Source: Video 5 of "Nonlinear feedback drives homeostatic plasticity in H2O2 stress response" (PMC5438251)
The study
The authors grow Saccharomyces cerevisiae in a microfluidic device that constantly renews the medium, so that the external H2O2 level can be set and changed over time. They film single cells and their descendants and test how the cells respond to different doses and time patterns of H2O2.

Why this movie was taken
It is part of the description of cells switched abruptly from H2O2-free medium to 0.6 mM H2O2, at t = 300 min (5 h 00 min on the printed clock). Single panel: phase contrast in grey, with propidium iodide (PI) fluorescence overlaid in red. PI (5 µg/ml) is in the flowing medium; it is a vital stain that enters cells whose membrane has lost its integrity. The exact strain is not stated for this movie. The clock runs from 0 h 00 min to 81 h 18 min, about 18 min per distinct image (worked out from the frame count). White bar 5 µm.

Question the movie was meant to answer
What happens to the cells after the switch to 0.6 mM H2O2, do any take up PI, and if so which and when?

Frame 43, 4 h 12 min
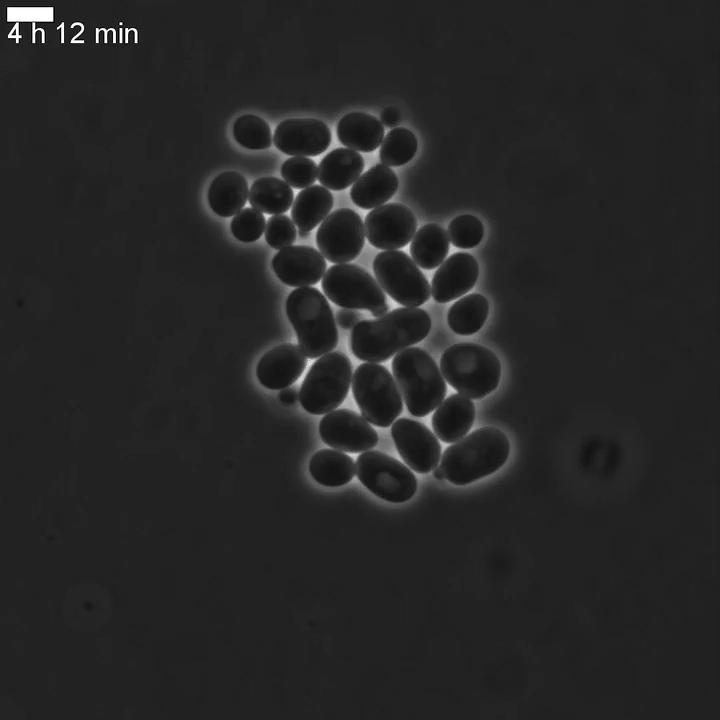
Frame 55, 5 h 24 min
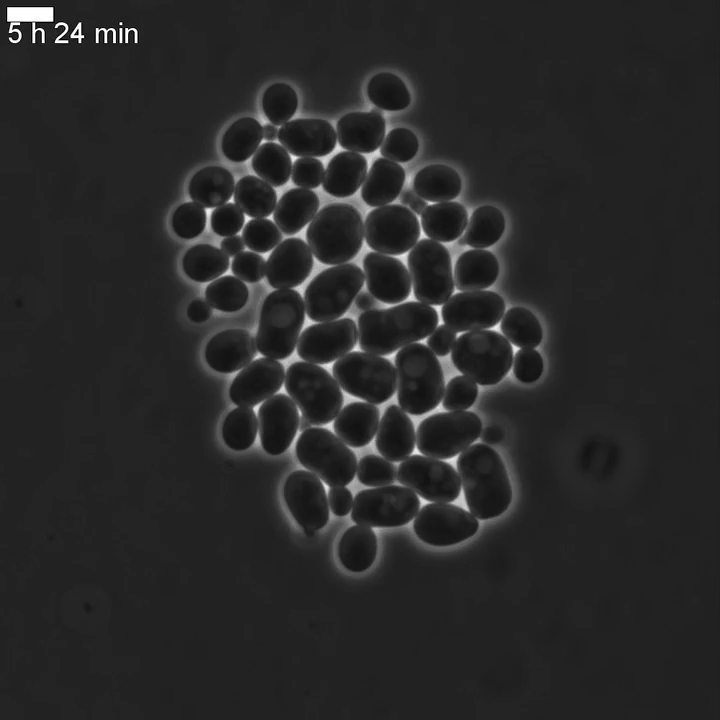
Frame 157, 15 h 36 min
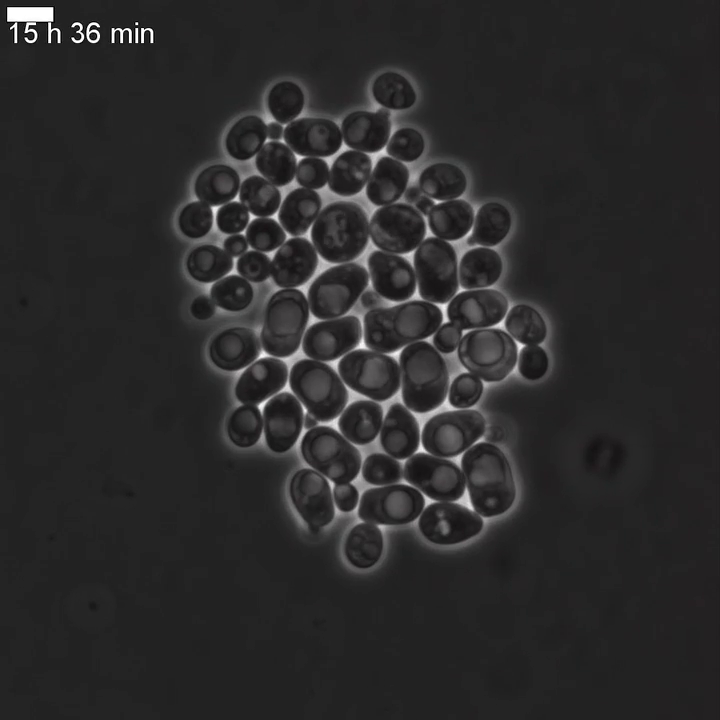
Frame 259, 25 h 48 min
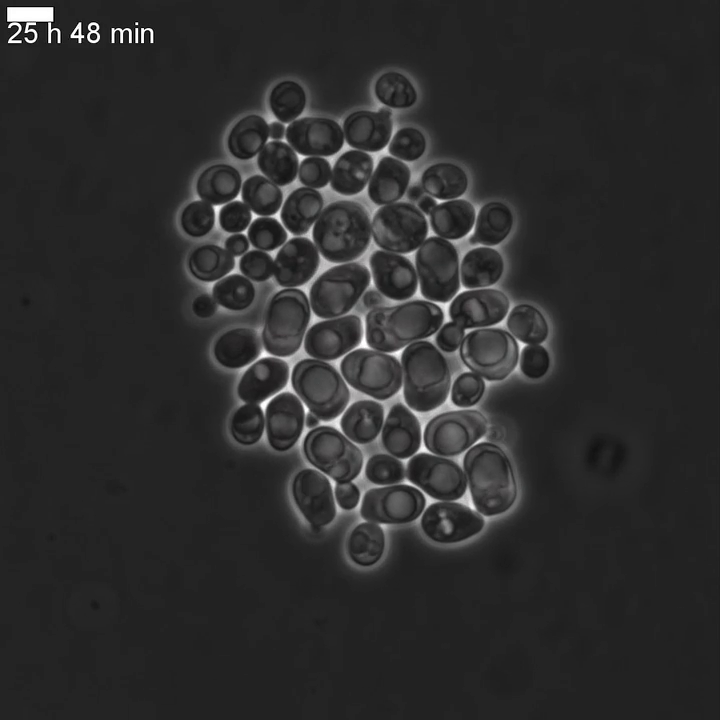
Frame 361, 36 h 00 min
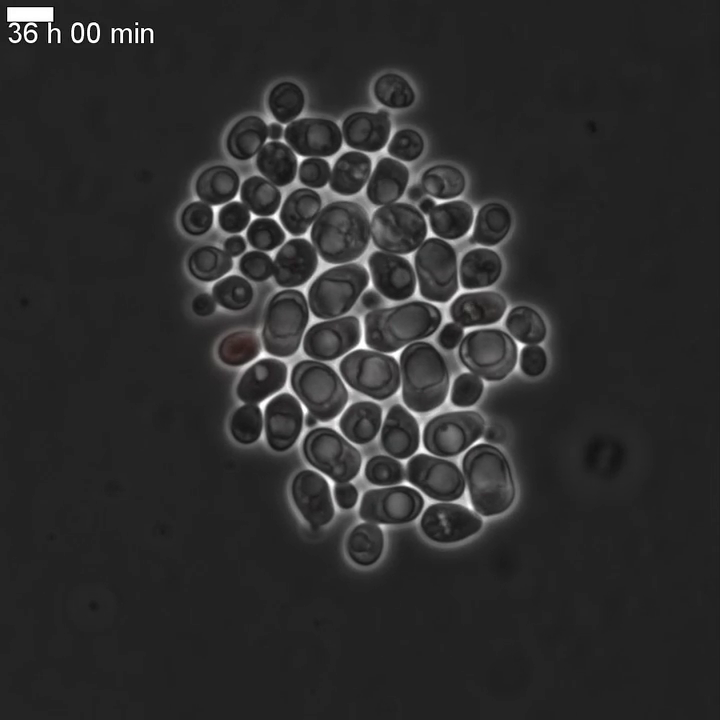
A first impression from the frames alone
The two founder groups differ in size and vacuole content, and in when their membranes fail. Seen in frames: descendants of the lower founders are mostly larger and more elongated, with prominent vacuoles soon after the switch. The upper group has many smaller, rounder, denser cells. The lower half floods mainly around 46 to 61 h, the upper mainly after about 55 h to 80 h (medians about 51 h and 64 h in the notes). Size does not predict survival within each half, so the split looks group-level. Inference: survival time under lethal peroxide may be inherited over several divisions, through scavenging capacity, metabolic state, or even a ploidy difference between founders (elongated larger cells would fit a diploid). Position and flow are confounded with ancestry here.

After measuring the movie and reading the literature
Bigger-celled yeast family ruptures sooner in peroxide
In one colony grown from two yeast families, the family with almost twice the cell volume lost membrane integrity about 10 hours (median) earlier in lethal peroxide (31 of 31 measured cells before the other family's median), but family, place in the colony and influence of dying neighbours could not be separated.

What is missing comes first: no DNA was measured, there is one PI colony, and family and position overlap. Within those limits, the movie shows two yeast families that differ before stress and fail at different times.

I followed cells by eye from the first frame and assigned 60 to the upper (29) or lower (31) founders; the paper counted 123. The lower founders are 72-74 µm3, the upper 24-44. The larger half of each family averages 66-70 and 36-39 µm3 in every later frame measured. Single cells overlap: 13 of 31 lower and 2 of 29 upper cells exceed 50 µm3. Three other colonies measured look like the upper family, and the two founder clusters of video 3 are equal. So the lower family is an inherited large-cell variant, seen before peroxide. The 1.7-1.9 ratio resembles published genome doubling in this background, 48.0 to 82.9 fl. That cause is inferred, as is the same-mating-type reading, which rests on two or three buds.

After the switch, lower-family vacuoles brighten faster from about 7 h, but not at matched volume: mostly a size effect.

Nearly all cells take up PI in a sharp step; lower cell 38 does not, staying faint from about 31 h. Median step is 52.8 h below and 62.4 h above. All 31 lower cells step before the upper median; 18 of 29 upper cells outlast every lower cell. Neither size nor place predicts the step within a family. In 8 of 8 touching cross-family pairs the upper cell is later, a step matched by 0.2% of straight cuts.

Three measurements go against a pure family effect. A straight cut chosen afterwards fits slightly better (R2 0.53 vs 0.50). In a joint fit the cut keeps t=2.5 and family falls to 1.8. And neighbours rupture together more than chance, 45% against 24% within families, p=0.0005, so spread, local conditions or close kinship contribute. I put ancestry as main cause at even odds.

Rupture time is not survival: the paper reports growth arrest and eventual PI entry in all cells at this dose. Its supplement shows the lower half red first but plots one pooled curve labelled WT. That curve probably mixes two cell types. Size effects of ploidy and spontaneous autodiploids are known; a rupture-time difference was not found in my searches and needs repeat colonies with positions swapped.

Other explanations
1. Position or local environment (about 0.25 for timing). For: post-hoc cut beats clade in the joint fit (t 2.5 vs 1.8). Against: no slope inside either clade; no effect of cavity position on fate in the paper, p=0.97, a different readout on a larger scale.
2. Spread between neighbours or shared local timing (about 0.25). For: 45% vs 24% expected, p=0.0005. The 18 min sampling cannot show direction, and close relatives also touch, so shared lineage would look the same. Against as sole cause: 8/8 border pairs differ by 4.8-26.4 h.
3. Individual size. Against: no within-clade effect; gap persists at matched volume; the two largest U cells (19, 21) flood at 76.8 h.
4. For the size state: haploid size or aneuploid mutant (about 0.2), not separable here; metabolic, mitochondrial or age state (about 0.15), less expected because daughters are large too and growth is similar; mated a/alpha diploid (0.05), against the few budding positions seen.
5. Imaging artefact: rejected for the clade difference; repeated frames removed, drift corrected, jump and half-maximum times within 2.4 h, weak cells dropped without change. Glow from neighbours may set the time of weak cells such as 38.

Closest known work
Nearest: PMC9581932 (opened at passages): isogenic MATa 1N-4N BY4741, 48.0 to 82.9 fl from 1N to 2N. Same: size ratio. Differs: no peroxide rupture timing in the passages read.
PMC8496219 (opened at passages): spontaneous autodiploidization differs between BY4741 and W303; earlier work suggested BY populations fix autodiploids more often. Same: plausible origin. Differs: evolution experiment.
PMC8703914 (opened at passages): wsc1 diploids lose wall and membrane integrity independent of mating type. Same: ploidy alters membrane failure. Differs: needs the mutant, no peroxide.
PMC9883461 (opened at passages): yeast diameter rises with ploidy.
PMC3348152 (not opened): age-correlated stress protectant; differs: age, not founder line.
PMC5007472 (not opened): PI perfusion in a microfluidic device, in bacteria.
Left as new: the rupture-time difference between two size classes under continuous peroxide, one colony; not found in 9 searches.

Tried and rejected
Vacuole content as an independent trait: not supported at matched volume. Size as individual predictor: not supported within clades. Misplaced cells to split ancestry from position: four only, undecided. Joint clade plus cut model: did not favour clade. Sharp steps in every cell: fails for cell 38. Size split as usual in the paper's colonies: 0 of 3 measured. Vacuole brightness as predictor: weak in L (rho about -0.3 to -0.5 from 8 h on), absent in U, uncorrected for many tests.

